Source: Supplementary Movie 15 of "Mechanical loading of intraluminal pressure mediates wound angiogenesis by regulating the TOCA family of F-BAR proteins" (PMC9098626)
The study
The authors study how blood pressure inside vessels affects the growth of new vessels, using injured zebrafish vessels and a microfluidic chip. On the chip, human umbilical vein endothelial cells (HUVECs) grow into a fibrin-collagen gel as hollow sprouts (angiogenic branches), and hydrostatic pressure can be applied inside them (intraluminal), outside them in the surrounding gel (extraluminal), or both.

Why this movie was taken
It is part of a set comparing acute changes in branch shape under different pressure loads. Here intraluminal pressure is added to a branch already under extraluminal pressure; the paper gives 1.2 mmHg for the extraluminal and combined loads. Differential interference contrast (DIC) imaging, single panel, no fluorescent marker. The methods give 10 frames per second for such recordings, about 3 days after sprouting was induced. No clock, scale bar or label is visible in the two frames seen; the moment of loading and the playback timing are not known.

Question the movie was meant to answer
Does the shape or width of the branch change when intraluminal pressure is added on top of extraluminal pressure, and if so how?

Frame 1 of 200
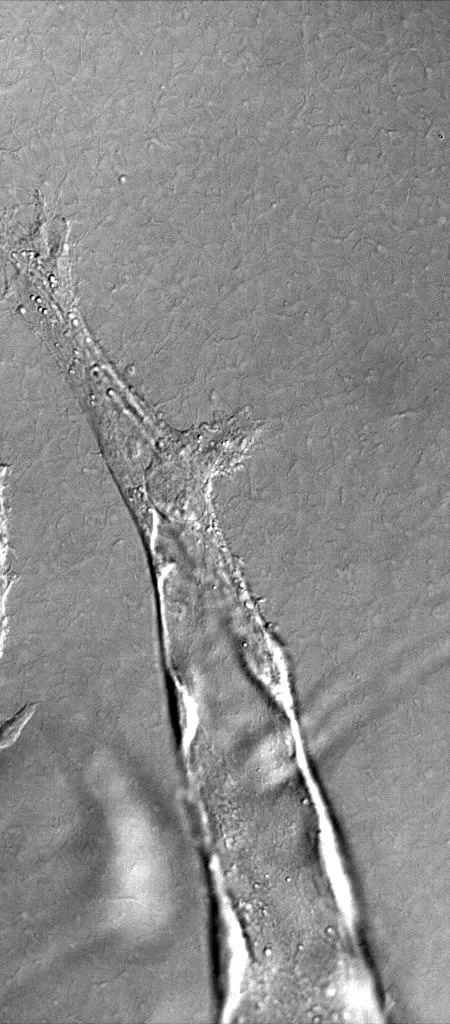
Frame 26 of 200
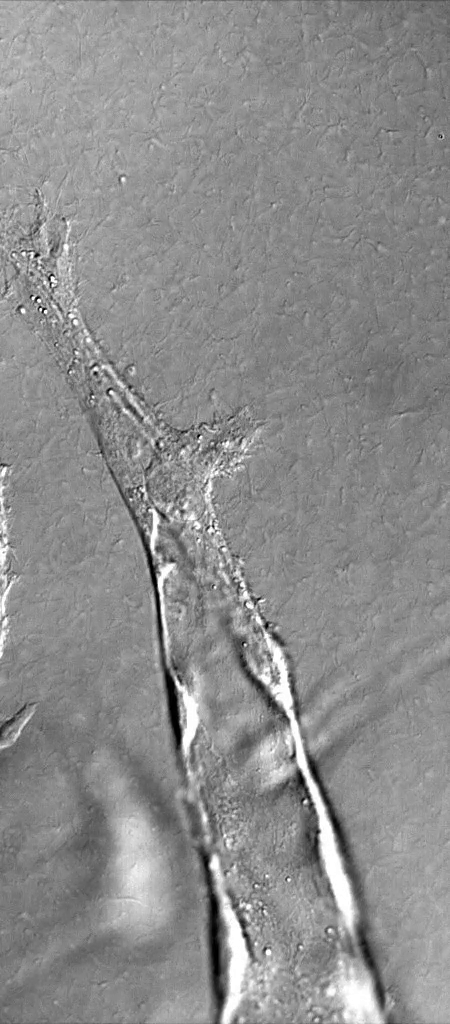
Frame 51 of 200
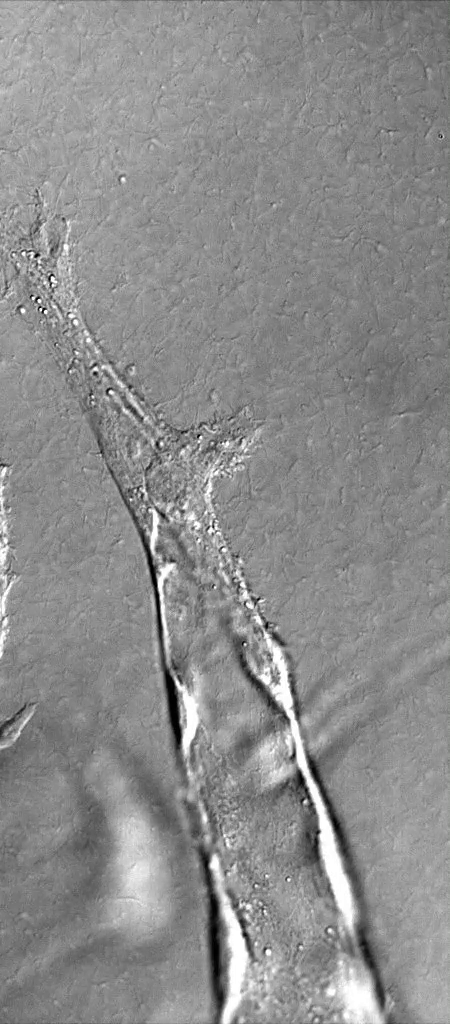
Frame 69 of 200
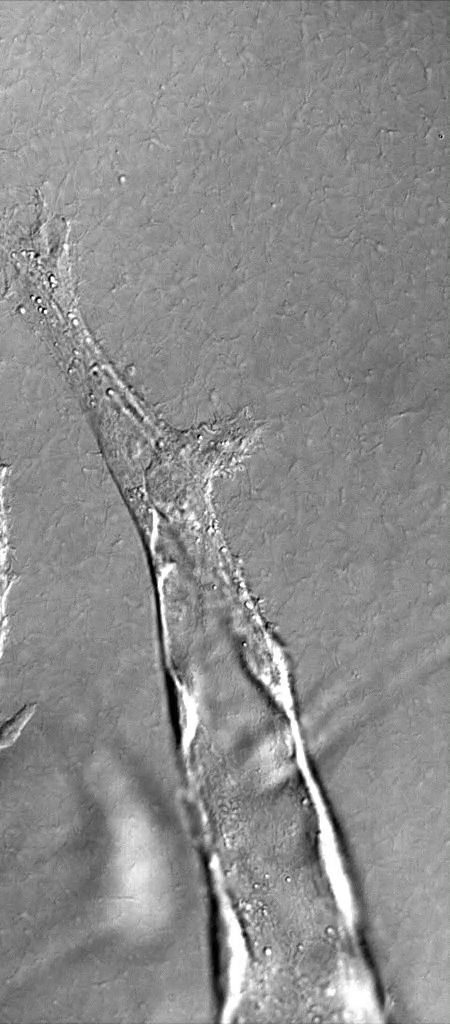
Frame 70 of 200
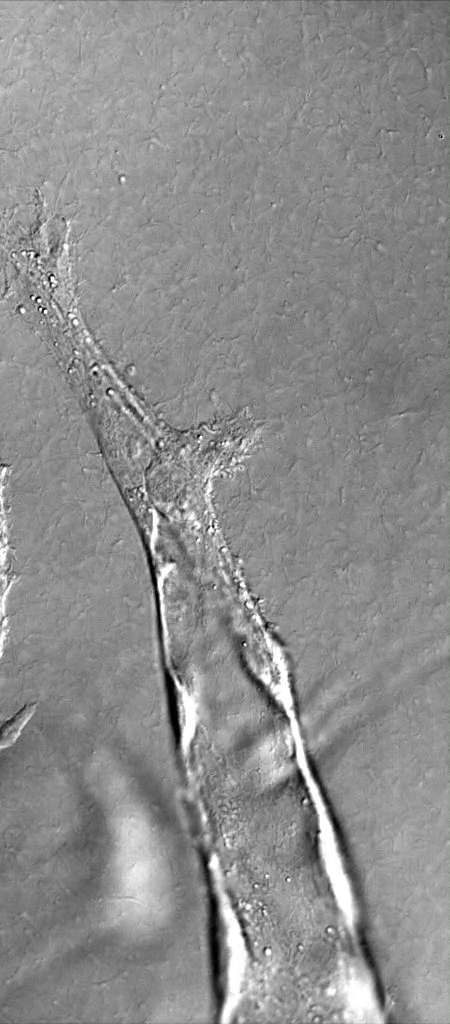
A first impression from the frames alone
Adding inside pressure recovers only a small part of the width lost to outside pressure. If Movie 14 shows this same branch, outside loading narrowed it by more than a tenth, and the widening here restores only about an eighth of that loss, fading by half. Nominally equal pressures on both faces should largely cancel, so a purely elastic tube should reopen much further. The inference is hysteresis: cells, attachments or gel may have rearranged during compression, or the gel may be compacted by the fluid load. A real pressure mismatch or drop along the branch is a plain alternative. If hysteresis is real, the order of loading would matter for the state of the vessel.

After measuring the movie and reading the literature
Squeezed vessel reopens only slightly under inside pressure
In the one filmed lab-grown vessel, narrowed by about an eighth under pressure from the surrounding gel, adding pressure inside gave back only about a tenth of the lost width; the paper already says so, and the cause cannot be told from the movies.

The cause of the poor reopening is untested: no movie measures pressure at the vessel, releases the outside load or reverses the order. What is seen comes from one branch and one loading event.

In that branch the first reader's observation holds. Movies 14 and 15 show the same branch at the same scale: cells and debris match, background patches register to about a pixel, and Supplementary Fig. 7d presents one series. At six of six levels, outside pressure (EP) cost 10-16% of the width by the start of Movie 15. After a disturbed stretch near frame 97 of Movie 14 the narrowing was close to linear and unfinished when the movie ended, with 5-9.5% gone. About half the loss fell in the unfilmed gap, during which the side lobe changed from smooth to spiky.

Adding inside pressure (IP) moved both walls outwards at frame 70 within about one second. The gain was about 1.6% of width, 6-16% of the loss (mean about 10%). The reported fading is only partly there: outer width fell at four of six levels, losing 17-45% of the gain; two upper levels kept it. Three lower left-wall patches lost 59-78%, while the right wall at one level did not fall. Far gel moved by about 0.1 px and sharpness did not change, so this is not drift or focus. Similar tracking finds an 18% widening under IP alone in another branch (Movie 13, one level).

Hysteresis cannot be decided. It needs equal pressures at the wall, and pressure was checked only at a channel inlet. A fast step then a slow decline fits lumen pressure arriving before gel pressure evens out, but Movie 13 holds its widening, which speaks against simple leakage. Slow recovery of gel or cells fits the slow narrowing, but only about 13 s follow the step, and slow is not irreversible. EP always came first, so order was never tested.

The core result is in the paper: shrunken vessels were 'only slightly expanded' by added IP, and shrinkage 'persisted'. In what I read it gives no widths, time course or fading and does not discuss hysteresis. One caution: the 'Extra.' panel appears to come from the end of Movie 14, when the branch was wider than at the peak of Movie 15 at all six levels, so that panel pair does not isolate what IP did (inference). I score it low: real, already reported, one branch, mechanism open.

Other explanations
1. Hysteresis or slow recovery of cells, attachments or gel (about 35%). For: EP narrowing is slow, near-linear and unfinished in Movie 14; the side lobe changes from smooth to spiky between the movies, so cells changed in the gap; two upper levels keep their gain. Against: EP was never released on film; about 13 s follow the step; most of the lower shaft loses gain instead of creeping wider. Movie 16 walls shift within a few frames on IP release, with some later creep and part return at the upper left patches, which fits neither view cleanly. Slow narrowing does not show irreversibility.
2. Pressure loss along the branch, partial blockage, or lower IP than stated (about 17%, overlaps with the leading guess). For: gain is larger at the lowest levels (9-16% against 6-9%). Against: small differences, one branch, ambiguous edges above.
3. Drift, focus, scale or different branches: under 3%.

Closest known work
PMC9098626 (opened, the source) is the nearest: same branch, same result in words and picture. Left over here: the numbers, the off-camera half of the narrowing, and the partial fading at 4 of 6 levels, all in one branch. PMC5714996 (opened, passages): collagen membranes lose water under tension, reversibly; no vessel, no opposed pressures. PMC11297954 (opened, passages): hydrostatic pressure on endothelial cells and sprouting; no acute width under opposed pressures in those passages. PMC9741423 (opened, passages): HUVEC lumens on a chip; no pressure-width test. PMC5421866, PMC5385877, PMC10613172 (not opened, search abstracts): tumour vessel compression and a poroelastic model; not tests of this sequence.

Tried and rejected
Drift, focus jump and scale mismatch: rejected. Continuing EP creep as the cause of fading: unlikely, since no level was narrowing before frame 70. Regular jumps in frame difference every 30 frames occur in Movies 13 and 14 too: probably compression keyframes. y760 and y800 left out because the left wall is unclear. Uniform fading along the whole shaft: rejected, 4 of 6 levels only. Movie 16 width not given. First scale check failed on a library error and was rerun. Searches showed no prior test of inside after outside pressure on a sprout; titles and abstracts only.

